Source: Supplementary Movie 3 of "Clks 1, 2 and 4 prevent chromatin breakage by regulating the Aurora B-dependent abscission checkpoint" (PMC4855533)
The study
The authors inhibit or deplete the Cdc-like kinases Clk1, Clk2 and Clk4 in cultured human cells and examine the last stage of cell division, when two daughter cells are still joined by a narrow bridge with the midbody, a bundle of microtubules, in it.

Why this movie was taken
It is the drug-treated case in a comparison with untreated cells. Human colon carcinoma BE cells transiently expressing mCherry-tagged α-tubulin (red, reports tubulin and microtubules) were treated with TG003 (1 µM in the paper), an inhibitor of Clk1, Clk2 and Clk4. Single panel, red fluorescence only, widefield inverted microscope, 40x objective, 37 °C. A separate movie gives phase contrast for this condition. One frame every 5 min for 25 min; the printed counter (min:sec) runs from -10:00 to 15:00. The caption does not say what time zero marks. No scale bar is visible in the frames supplied.

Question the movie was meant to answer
In a dividing cell treated with the Clk inhibitor, what happens to tubulin at the midbody, and when?

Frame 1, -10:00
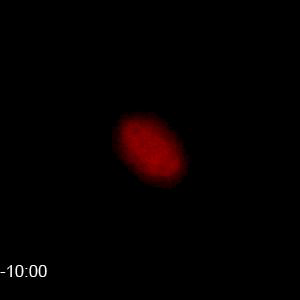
A dividing human cell separates in two steps. After the chromosomes part, antiparallel microtubules bundle between the two sets, and an actomyosin ring pinches the cortex inward around them. The bundle is compacted into the midbody, inside a narrow bridge that still joins the daughters. In other human cell lines this bridge often lasts an hour or more, until microtubules beside the midbody are disassembled and ESCRT-III filaments cut the membrane. Aurora B helps hold off that cut, particularly when chromatin is caught in the bridge. Clk kinases are best known for phosphorylating splicing factors; blocking Clk1, 2 and 4 with TG003 tests whether they also control how long the bridge and its microtubules persist.

At this point the BE cell is still a single body, with no furrow, bridge or midbody. Its mCherry-α-tubulin fills a smooth oval, about one and a half times as long as wide and near-equal toward its two ends, and no spindle can be resolved; widefield blur and the unpolymerised tubulin pool could hide one. The compact, elongated outline would fit a rounded mitotic cell, perhaps in anaphase and lengthening along its spindle axis, but without a chromosome marker the stage is a guess. Any midbody must therefore form later in the sequence.

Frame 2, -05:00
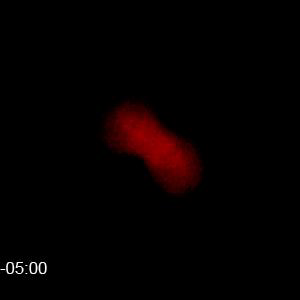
The cell has begun cytokinesis: within five minutes it has lengthened by about a third along its former long axis and its cortex has drawn in around the middle, leaving two lobes joined by a broad waist still about 70% of the earlier width. That supports the earlier guess of anaphase. The furrow is probably driven by RhoA-activated actomyosin, which the spindle midzone positions through centralspindlin and Ect2 in other animal cells; none of these is labelled here.

mCherry-α-tubulin now runs brightest along the axis through the waist, while the outer ends of both lobes are dimmer. A thinner waist holding only diffuse tubulin should look fainter in widefield, so this enrichment probably reports central spindle microtubules being gathered by the closing furrow, though single bundles are unresolved. It is still too wide to call a midbody. TG003 has therefore not prevented furrowing in this cell, and any effect on the bridge would come later.

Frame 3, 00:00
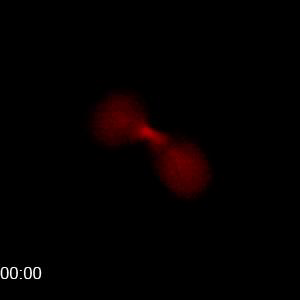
The furrow has closed almost completely within five minutes, so the cell is now two rounded daughters joined by a narrow intercellular bridge. mCherry-α-tubulin is concentrated in a short rod along that bridge, brighter than either daughter and than the wider waist before it. So thin a neck holding only soluble tubulin should look dim, so the rod is very probably the central spindle compacted into an early midbody, which strengthens the earlier reading of gathered midzone microtubules. In other animal cells PRC1 and centralspindlin hold such antiparallel bundles together.

The rod is brightest beside one daughter and fades toward the other, which could be uneven bundling or a tilted bridge. Both daughter bodies have dimmed, perhaps from loss of remaining spindle microtubules, though bleaching or focus could contribute.

TG003 has therefore not blocked furrow ingression or microtubule compaction here. Time zero probably marks this first midbody-like stage; how long its tubulin persists is now the test.

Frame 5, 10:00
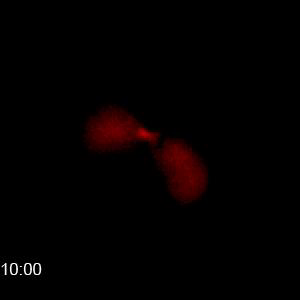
The daughters have probably lost bridge microtubules on one side of the midbody, between 05:00 and 10:00. At 05:00 the mCherry-α-tubulin rod was still full length, joined to both daughters and as bright relative to them as at 00:00. By 10:00 it is about 40% shorter, and beside one sister the signal has dropped to about a fifth of that in the bodies, leaving only a faint strand along one edge. In HeLa cells spastin, recruited by ESCRT-III, cuts microtubules on one side of the midbody about 90 min after furrowing and well before the membrane is cut (PMC10908825). The companion untreated BE cell is a closer baseline, and its bundle still joins both daughters at 10:00. This break therefore looks early, as expected if Clk inhibition weakens an abscission delay, though that rests on one cell each.

The membrane is unlabelled and very dim signal is clipped to black, so a thin tubulin-poor bridge could remain. Abscission is not shown.

Both daughters have become more elongated. They look slightly brighter over smaller outlines, but bodies and rod brightened together at 05:00, so overall signal shifts are a simpler reading than regrowing interphase microtubules.

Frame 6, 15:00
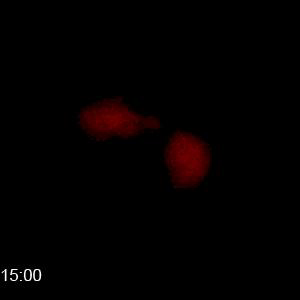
The daughters have lost the dense midbody microtubules, the second step after the one-sided break. The bright mCherry-α-tubulin rod is gone; one daughter keeps only a stub, at under half the peak brightness of its own body, and the faint strand to its sister has vanished, leaving a dark gap. Both bodies stay about as bright as before, so bleaching is unlikely, though a midbody tilting out of focus could contribute. The stub is probably retracting cytoplasm or a residue of the bridge. The companion untreated BE cell at the same clock time still has a rod brighter than its daughters and linked to both, so this loss looks premature.

In other human cells, the midbody core often stays tubulin-rich after the flanking microtubules are cut, so losing it too suggests the bundle itself was disassembled. Weakened Aurora B signalling is one possible cause: Clks phosphorylate Aurora B at the midbody, and blocking them speeds midbody loss (PMC8699595). This movie does not report it.

The sister has rounded up and the daughter with the stub has lengthened, while their centres moved slightly apart. That could follow release of the bridge, and the furrow has not regressed. Abscission remains only possible, because in HeLa cells the membrane cut follows the microtubule cut by about three hours on average (PMC10908825).

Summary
A dividing animal cell pinches its cortex around the central spindle, compacts those microtubules into a midbody, and later clears them from the bridge before the membrane is cut. This TG003-treated BE cell went through the visible part of that sequence in 25 minutes. At -10:00 it was a single oval, probably in anaphase. By -05:00 it had furrowed into two lobes, with mCherry-α-tubulin strongest through a waist about 70% of the earlier width. By 00:00 the daughters were joined by a narrow bridge holding a bright tubulin rod, very probably an early midbody, which was still intact at 05:00. By 10:00 the rod had shortened and nearly lost its link to one daughter. By 15:00 the dense rod was gone, leaving a dim stub on the other daughter and a dark gap. Both daughters kept their tubulin signal and stayed apart, so the inhibitor did not block furrowing or midbody assembly here. Abscission is possible but unproven, because membrane is not labelled.

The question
Tubulin gathers at the midbody by 00:00, persists at 05:00, then is lost: on one side between 05:00 and 10:00, and from the dense rod between 10:00 and 15:00. In the companion untreated BE cell the rod outshines the daughters through 15:00, is still a weak local peak at 25:00 and is gone by 30:00, with no gap opening. Loss in the treated cell is thus roughly twice as fast and more abrupt, which fits Clk activity normally prolonging the midbody; a review reports that Clk inhibition speeds midbody resolution (PMC8699595). One cell per condition cannot establish this, and time zero is not defined in the caption. In HeLa cells the membrane cut follows the microtubule cut by about three hours on average (PMC10908825), so tubulin loss does not date abscission. The companion phase-contrast movie does not resolve the bridge; a membrane marker is needed.

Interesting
First, bridge tubulin was lost beside one daughter before the other, on the side that was already dimmest at 00:00 and 05:00. Initial asymmetry might predict the side of the first cut. The untreated bridge is also dimmer beside one daughter, so the asymmetry itself is probably not caused by the drug. I am confident of the asymmetry, less so of its cause, since tilt could contribute. Confocal stacks with EB3 and CHMP4B markers in many cells would test it.

Second, the dense rod itself disappeared, with no bright remnant left on either daughter. The core may have been disassembled rather than released intact. Confidence is moderate, because defocus could hide it. Imaging MKLP1 or Cep55 with tubulin in three dimensions would tell whether the midbody's protein scaffold survives its microtubules.

Third, as the bridge tubulin was lost, the daughters' centres moved slightly apart; the sister freed first became rounder by 15:00 while the one keeping the stub became longer. This could reflect release of tension through the bridge, but ordinary spreading would do the same, so confidence is low. Cutting the bridge by laser in untreated cells and comparing the recoil would test it. Brightness changes in the bodies are not a safe sign of microtubule regrowth, because signal over the whole cell rose and fell between frames.

